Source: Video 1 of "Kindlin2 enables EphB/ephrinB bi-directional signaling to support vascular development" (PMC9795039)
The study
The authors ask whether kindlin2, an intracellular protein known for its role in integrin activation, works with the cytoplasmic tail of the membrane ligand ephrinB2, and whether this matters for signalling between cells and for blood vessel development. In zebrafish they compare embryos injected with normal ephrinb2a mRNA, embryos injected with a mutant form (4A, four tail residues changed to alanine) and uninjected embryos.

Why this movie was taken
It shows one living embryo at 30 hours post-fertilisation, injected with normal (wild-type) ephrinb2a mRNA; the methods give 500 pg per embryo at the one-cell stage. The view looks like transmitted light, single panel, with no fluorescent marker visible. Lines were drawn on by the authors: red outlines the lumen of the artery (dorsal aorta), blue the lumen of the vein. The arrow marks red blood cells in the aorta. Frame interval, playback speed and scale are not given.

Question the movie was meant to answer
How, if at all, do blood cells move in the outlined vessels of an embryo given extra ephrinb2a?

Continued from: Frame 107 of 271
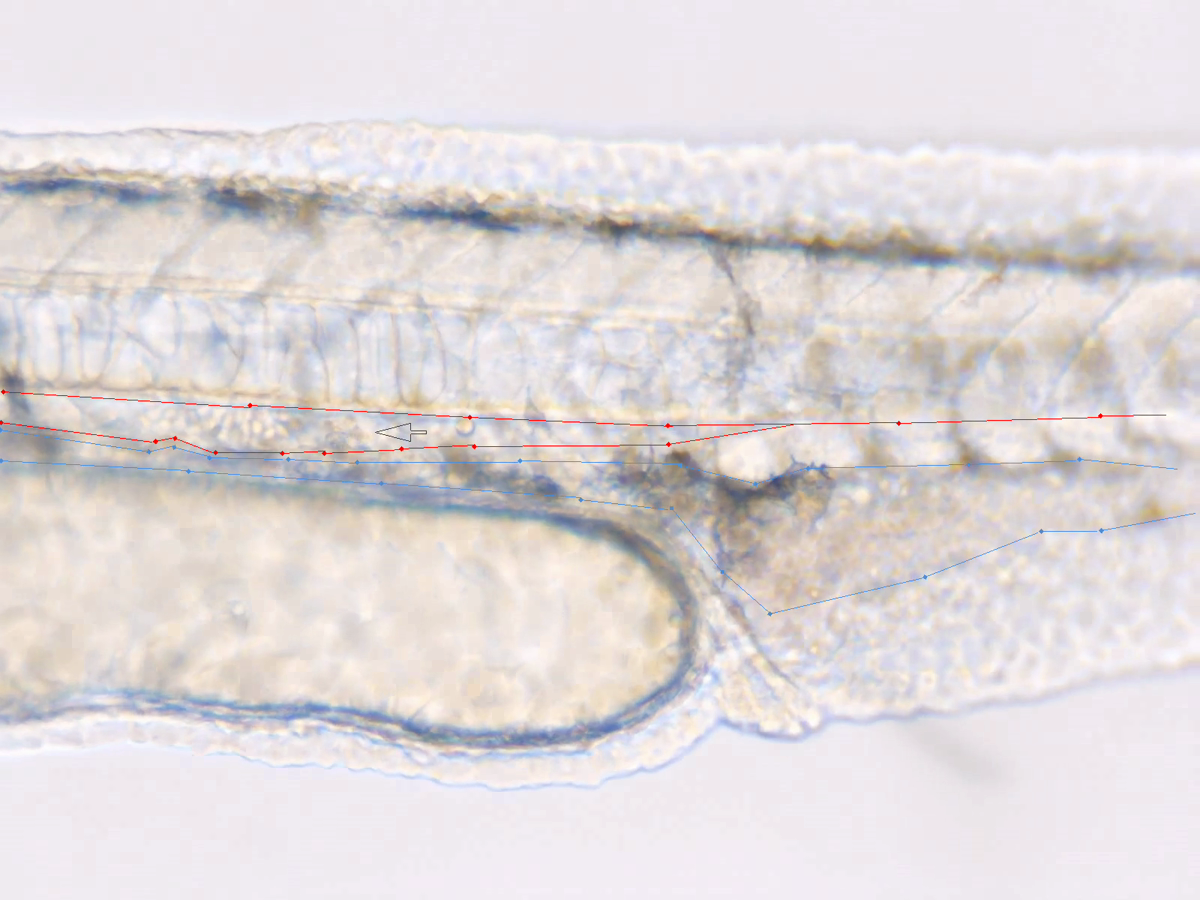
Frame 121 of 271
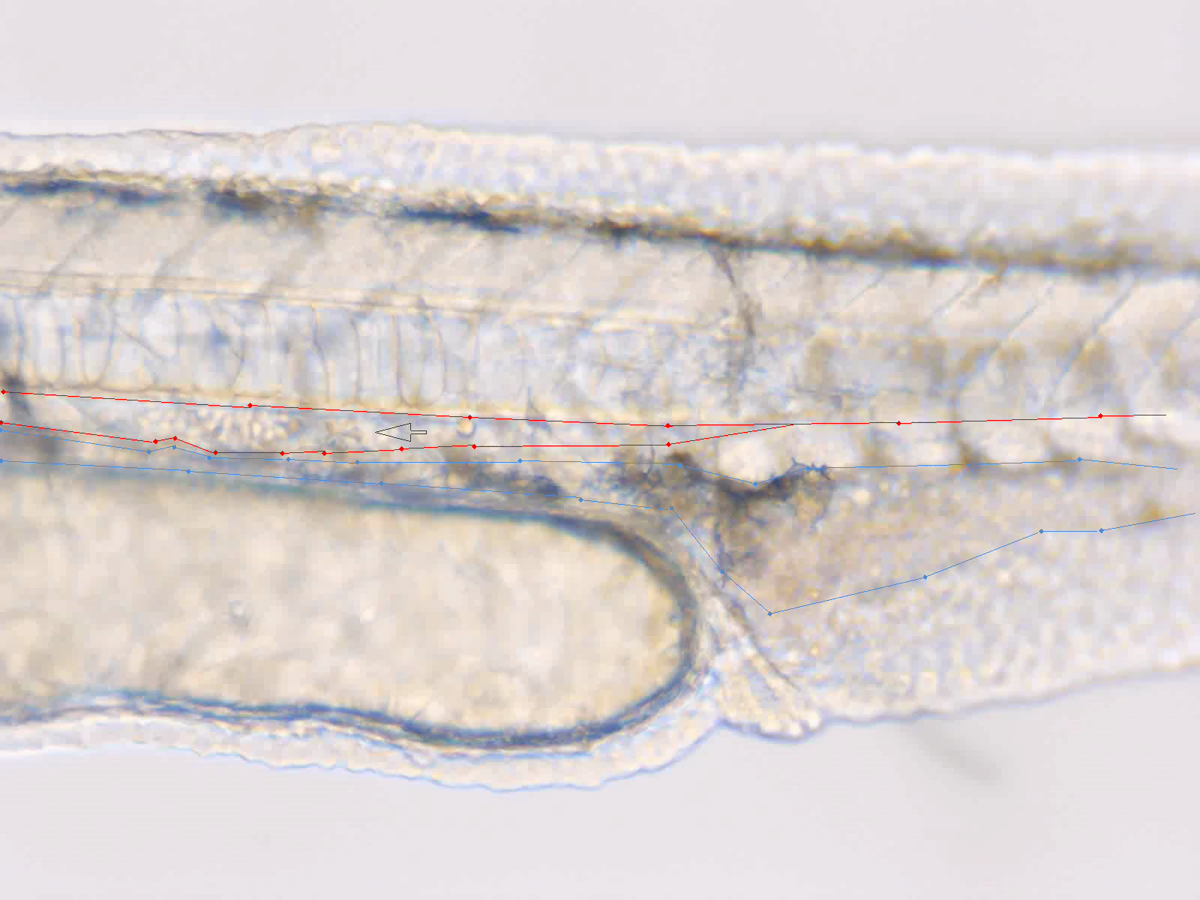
The aorta's cluster is pushed tailward once more and returns, headmost near frames 110 and 121 and tailmost near 113. The push takes about 3 frames and the return about 8. This asymmetry, repeated from beat to beat, suggests a brief pressure pulse followed by slow recoil of the vessel or of the packed cells. The end positions match, so the beat moves the cells without transporting them.

The vein is the useful contrast. The granular mass and the rounded cells beside the melanophore show no movement at this rhythm, although the same comparison reveals it easily in the aorta. The pulse therefore does not visibly cross to the vein here, and there is no sign of blood arriving from the tail or leaving toward the heart.

The body still trembles throughout, but all tissues share that. Aortic closure or a diversion nearer the head remain the leading explanations.

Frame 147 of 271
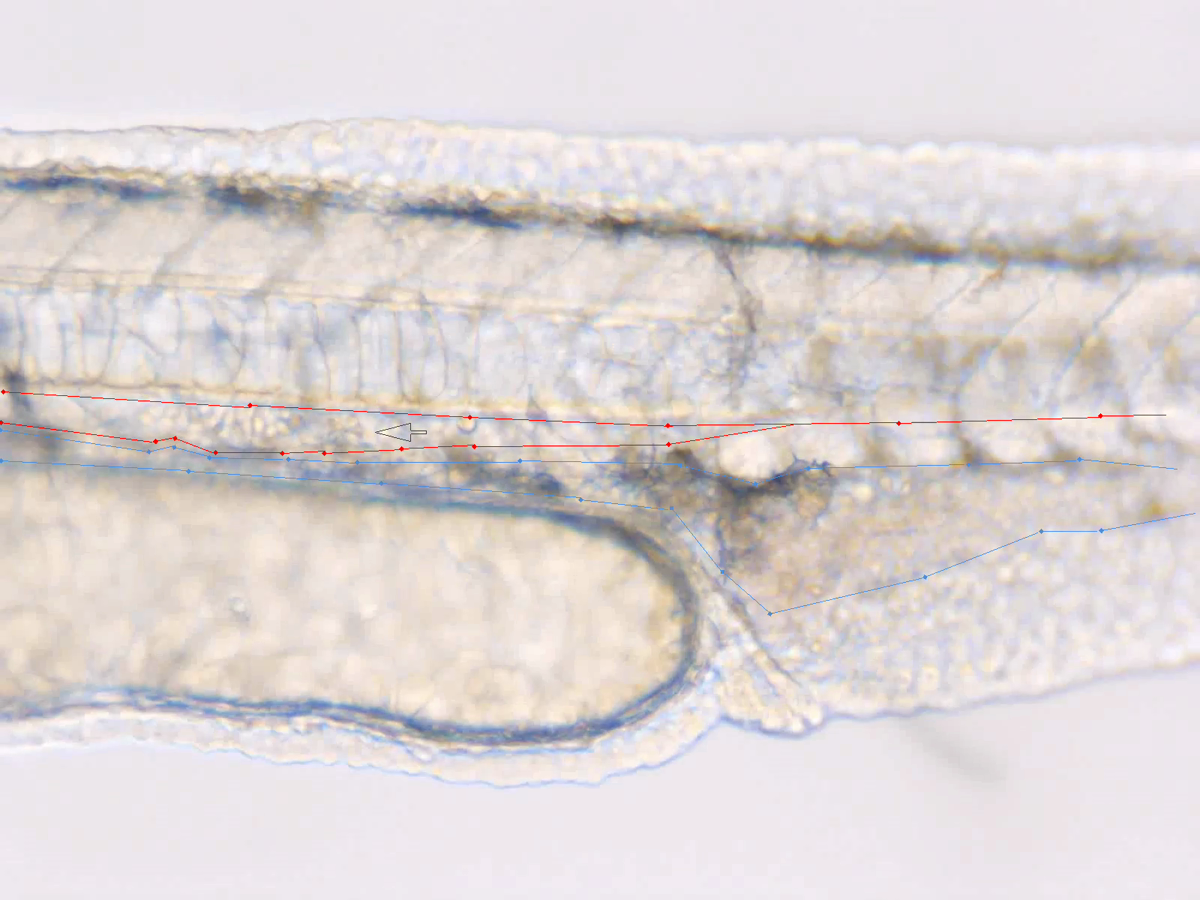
Blood still circulates on neither side, although the aorta keeps pulsing. The cluster ahead of the arrow is tailmost near frames 125 and 137 and falls back after each beat. It shows no clear gain of cells from the head side, so the heart is not visibly packing more blood into the tapered segment. A column already full to its closed end would behave this way.

The granular mass behind the cloaca neither drains, spreads nor rocks. It need not all be pooled blood: in normal embryos, primitive red cells form in the intermediate cell mass and the blood island region (PMC11434009), which reaches this part of the tail around the developing vein. Some of the material may be resident blood-forming cells, or cells that never entered circulation. Its stillness is therefore weaker evidence of failed flow than the aortic cells that are pushed at every beat and go nowhere.

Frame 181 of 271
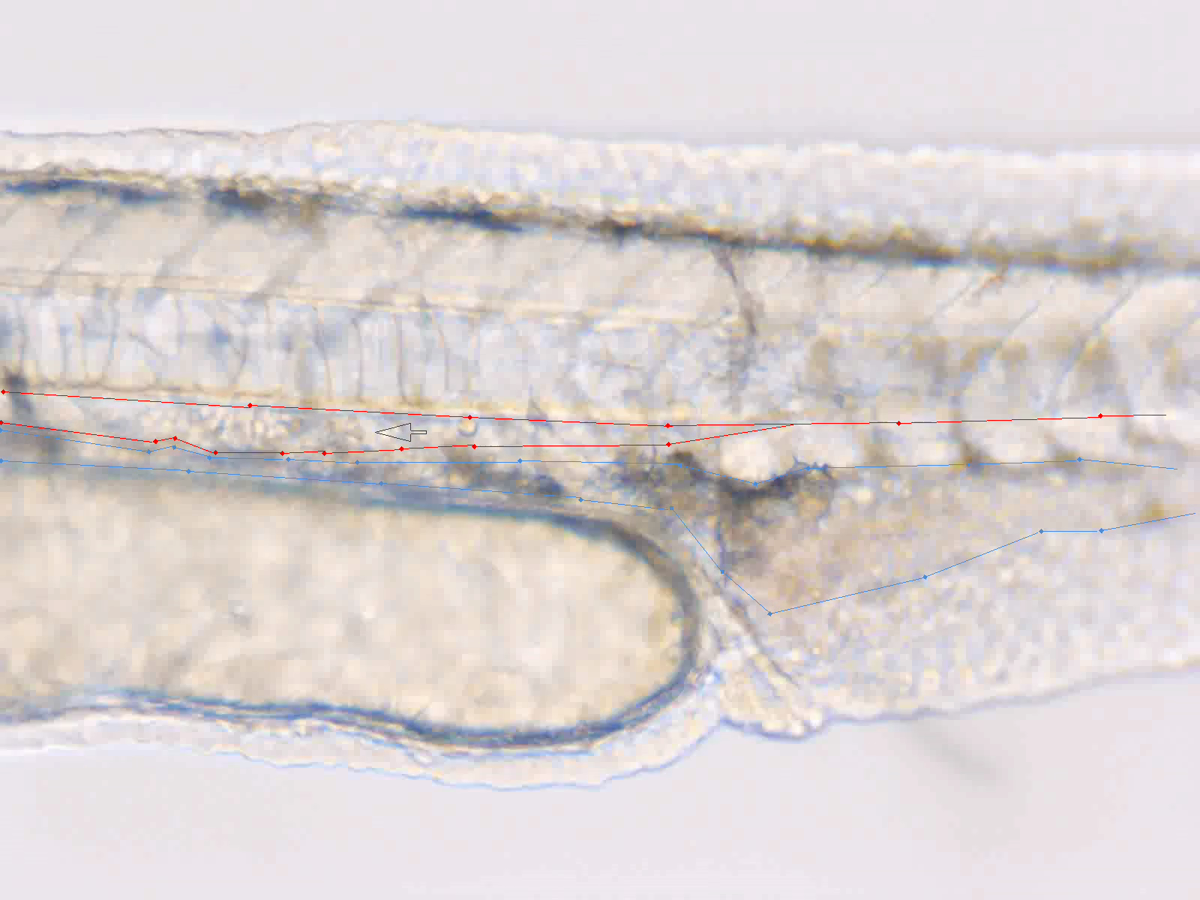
The aorta's cells continue to rock with the beat and gain no ground. The cluster ahead of the arrow is tailmost near frames 149, 160 and 172, and the single round cell behind the arrow stays at the same point with only a slight tremble. The vein's granular material shows no draining, filling or pulsing.

The surrounding tissue does not visibly deteriorate despite the lack of circulation: the notochord cells keep their borders and the muscle segments stay distinct. That is plausible because zebrafish embryos take oxygen largely from the water rather than from circulating red cells (PMC11441982). Intact tissue therefore does not argue against a real circulatory failure. With the regular beat, it makes general death or collapse of the embryo an unlikely reason for the blood failing to advance.

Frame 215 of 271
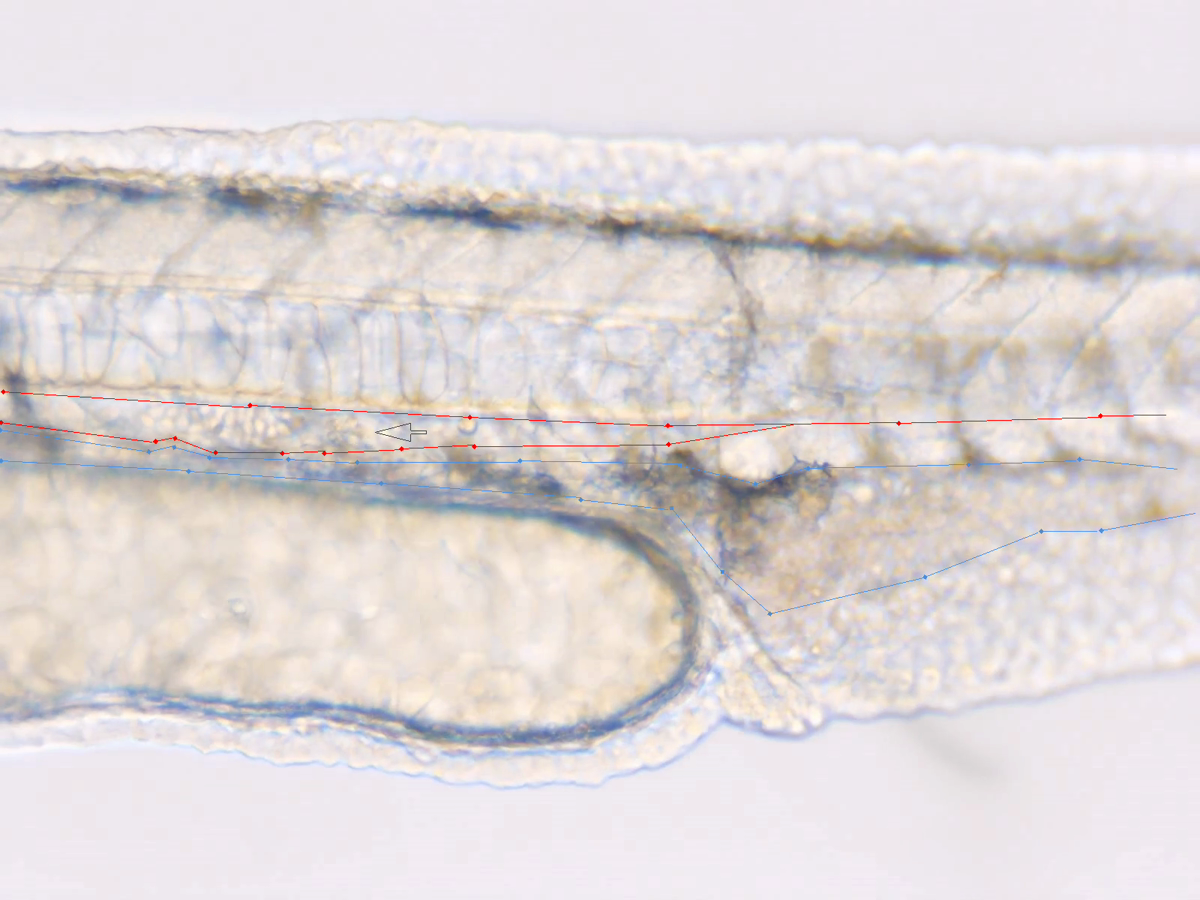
Blood in the aorta keeps rocking without passing on: the cluster ahead of the arrow is tailmost near frames 185, 196 and 208 and returns each time. The body trembles less than before, yet the rocking stays as large, which again separates it from body movement. The vein's granular material neither drains nor fills.

The cells need not have been pumped into this segment. In other work, venous cells sprout downward from the forming zebrafish aorta and separate from it by about 22 hours (PMC11441982), with early red cells nearby. If extra ephrinB2 disturbed that separation, some cells may have been enclosed as the aorta formed, and the beat now only nudges them. Injected mRNA has probably declined by this age, so the defect may be a lasting result of earlier mispatterning.

The muscle segment boundaries and notochord cells look orderly, so the body axis was not grossly disrupted, although EphB/ephrinB signals also act outside vessels. That favours a fairly selective circulatory defect, but one embryo without a control in view cannot establish its cause.

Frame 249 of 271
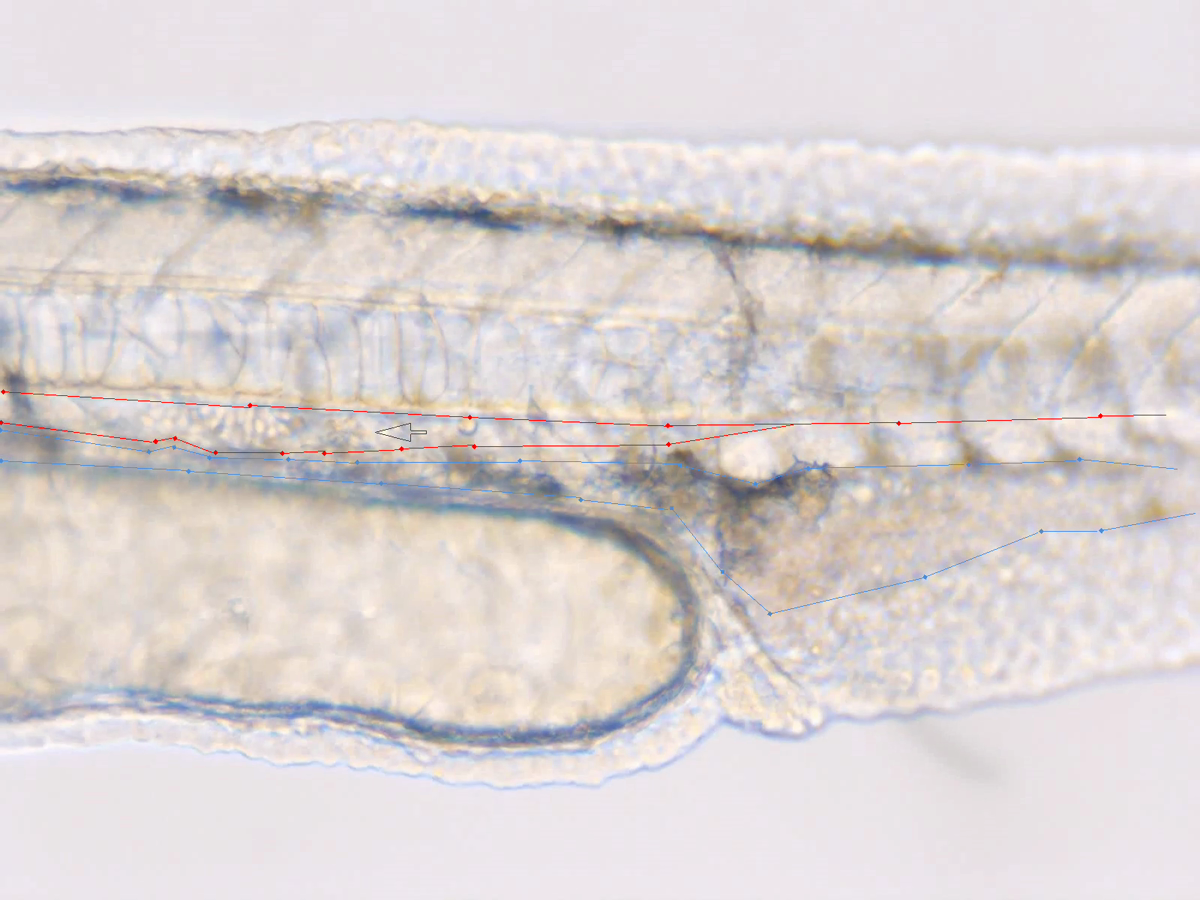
The circulation is unchanged: the aorta pulses and does not flow. The cluster ahead of the arrow is tailmost near frames 220, 230 and 242 and falls back each time, while the single round cell behind it stays put. The same cells have now been pushed through many successive beats, so this is a sustained failure to advance rather than a pause between beats, although the unknown frame rate means neither the heart rate nor the real duration can be given.

The clear, rounded space between the aorta's tapered end and the melanophore keeps its size and shape, no blood cell enters it, and it shows no movement at the cluster's rhythm. It could be tissue fluid or a piece of unperfused lumen. The pulse is visible in the cells toward the head and undetectable here, so it fades or is stopped between them. This favours a local block or a narrowed vessel, but fluid without particles could move unseen.

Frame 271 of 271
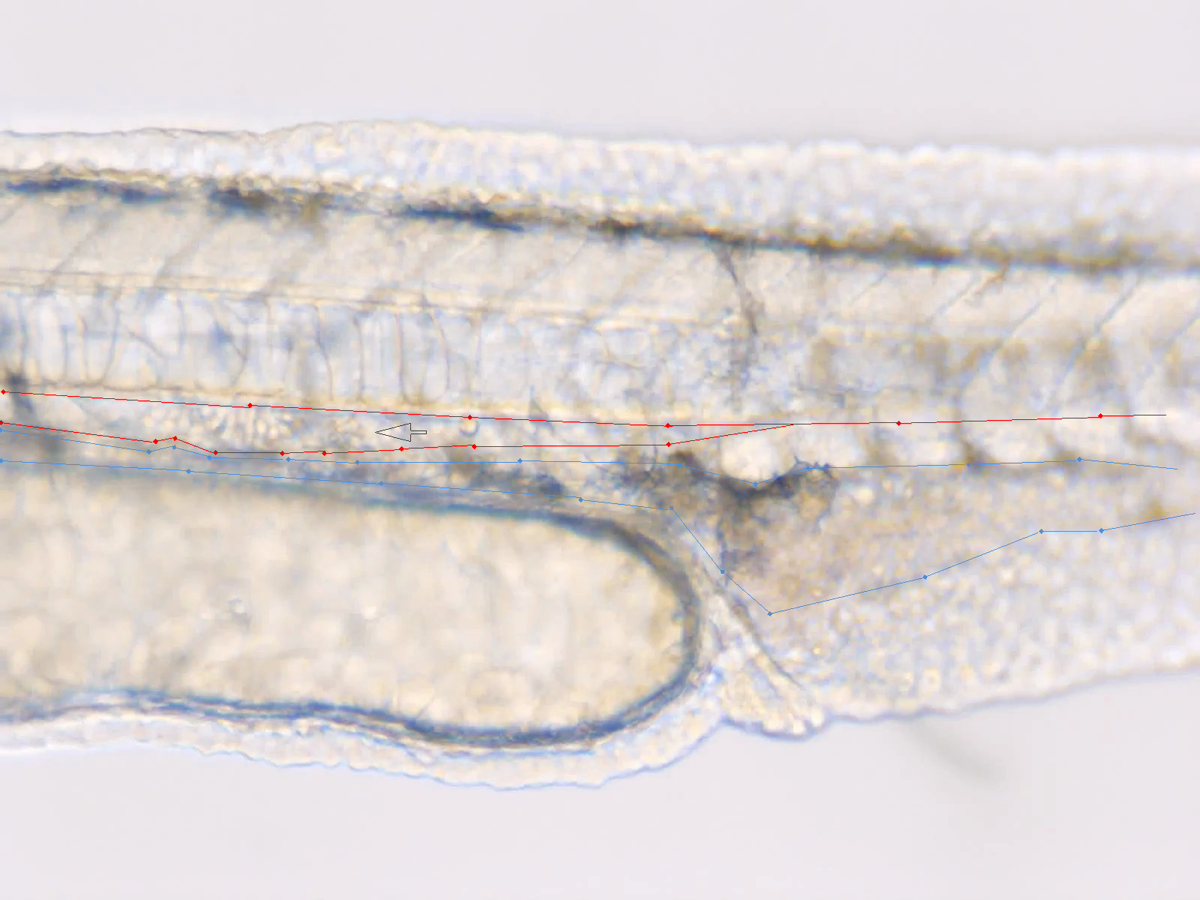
The movie ends with the aorta's blood still rocking in place. The cluster ahead of the arrow is tailmost near frames 256 and 265, completing about 23 evenly spaced beats over the movie, yet it lies where it began. So in this embryo given extra ephrinb2a, the beat reaches the aorta but no blood cell is seen to pass along it into the tail. The vein's granular contents neither drain, fill nor pulse.

The clear space beyond the aorta's taper is not isolated: similar pale patches continue tailward beneath the notochord between pigment cells, also without pulsing. They could be tissue or cell-free lumen, so complete closure at the taper remains the authors' outline rather than something the rocking cells prove.

Disturbed artery-vein sorting is a plausible cause. Whether it needs the ephrinB2 tail, and perhaps kindlin2, can be tested only against many 4A-injected and uninjected embryos.

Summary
In a 30-hour zebrafish embryo, the heart should drive blood tailward through the dorsal aorta, and the vein should return it. In other work, the aorta expresses ephrinB2 and the vein EphB4 (PMC3658992), and venous cells separate from the forming aorta by about 22 hours (PMC11441982), so extra ephrinb2a could disturb that separation. Times are frame numbers because the interval is not given.

From frame 1, blood cells occupy the aorta above the yolk extension, and the authors' outline tapers shut just behind it. The vein's outline widens behind the cloaca around granular, probably blood-rich material. Throughout, the cluster of cells ahead of the arrow rocks along the aorta: a tailward push of about 4 frames, then a return of about 8. It makes about 23 beats in 271 frames, one every 11.8 frames on average. The cells near the arrow swing by about a sixth of the width of the single round cell, those nearer the head less than half as far, and the round cell itself barely trembles. None gains ground. The whole embryo also trembles about every 3 frames, less so late in the movie; all tissues share this, so it is vibration rather than blood movement. The vein and the clear space beyond the taper show no pulse. Notochord and muscle segments stay orderly.

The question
Blood cells in the outlined aorta move to and fro with a regular beat but do not travel. The movie answers this clearly: the same cells return to the same places after every beat from frame 1 to frame 271. The heart is therefore almost certainly beating, though its strength is unknown. In the vein no flow or pulsing is evident, but individual cells are hard to follow and some may be resident rather than circulating. The movie does not show why flow fails: the heart is out of view and the closure is the authors' outline. In the paper's companion movies, the uninjected and 4A embryos circulate blood, and another ephrinb2a embryo sends it from aorta to vein by a short loop above the yolk extension. That supports an effect of normal ephrinb2a, but single embryos do not establish how often it occurs.

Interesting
1. The aorta carries a pulse without transport. A dead end near the taper would explain it, and so would a shunt nearer the head that takes the flow and leaves cells beyond it rocking. The rocking is near certain; the cause is not. Filming the heart and the whole trunk at high speed, with a fluorescent tracer in the blood, would separate these.

2. The single round cell hardly moves while cells a short way headward rock about five times as far. It may be stuck to the endothelium, or lie where the plasma is nearly still close to a closed end. Confidence is moderate that the pulse fades along this stretch. Injected fluorescent beads would show whether plasma moves past the cell.

3. The clear space beyond the taper, with similar pale patches tailward, and the widened vein show no pulse. The pale spaces could be cell-free lumen or tissue fluid; the vein's granular material could be pooled blood or the normal blood island (primitive red cells form in this region, PMC11434009). Confidence is low. Imaging kdrl:GFP with gata1:dsRed, compared with uninjected siblings, would show the vessel walls and which cells are blood.

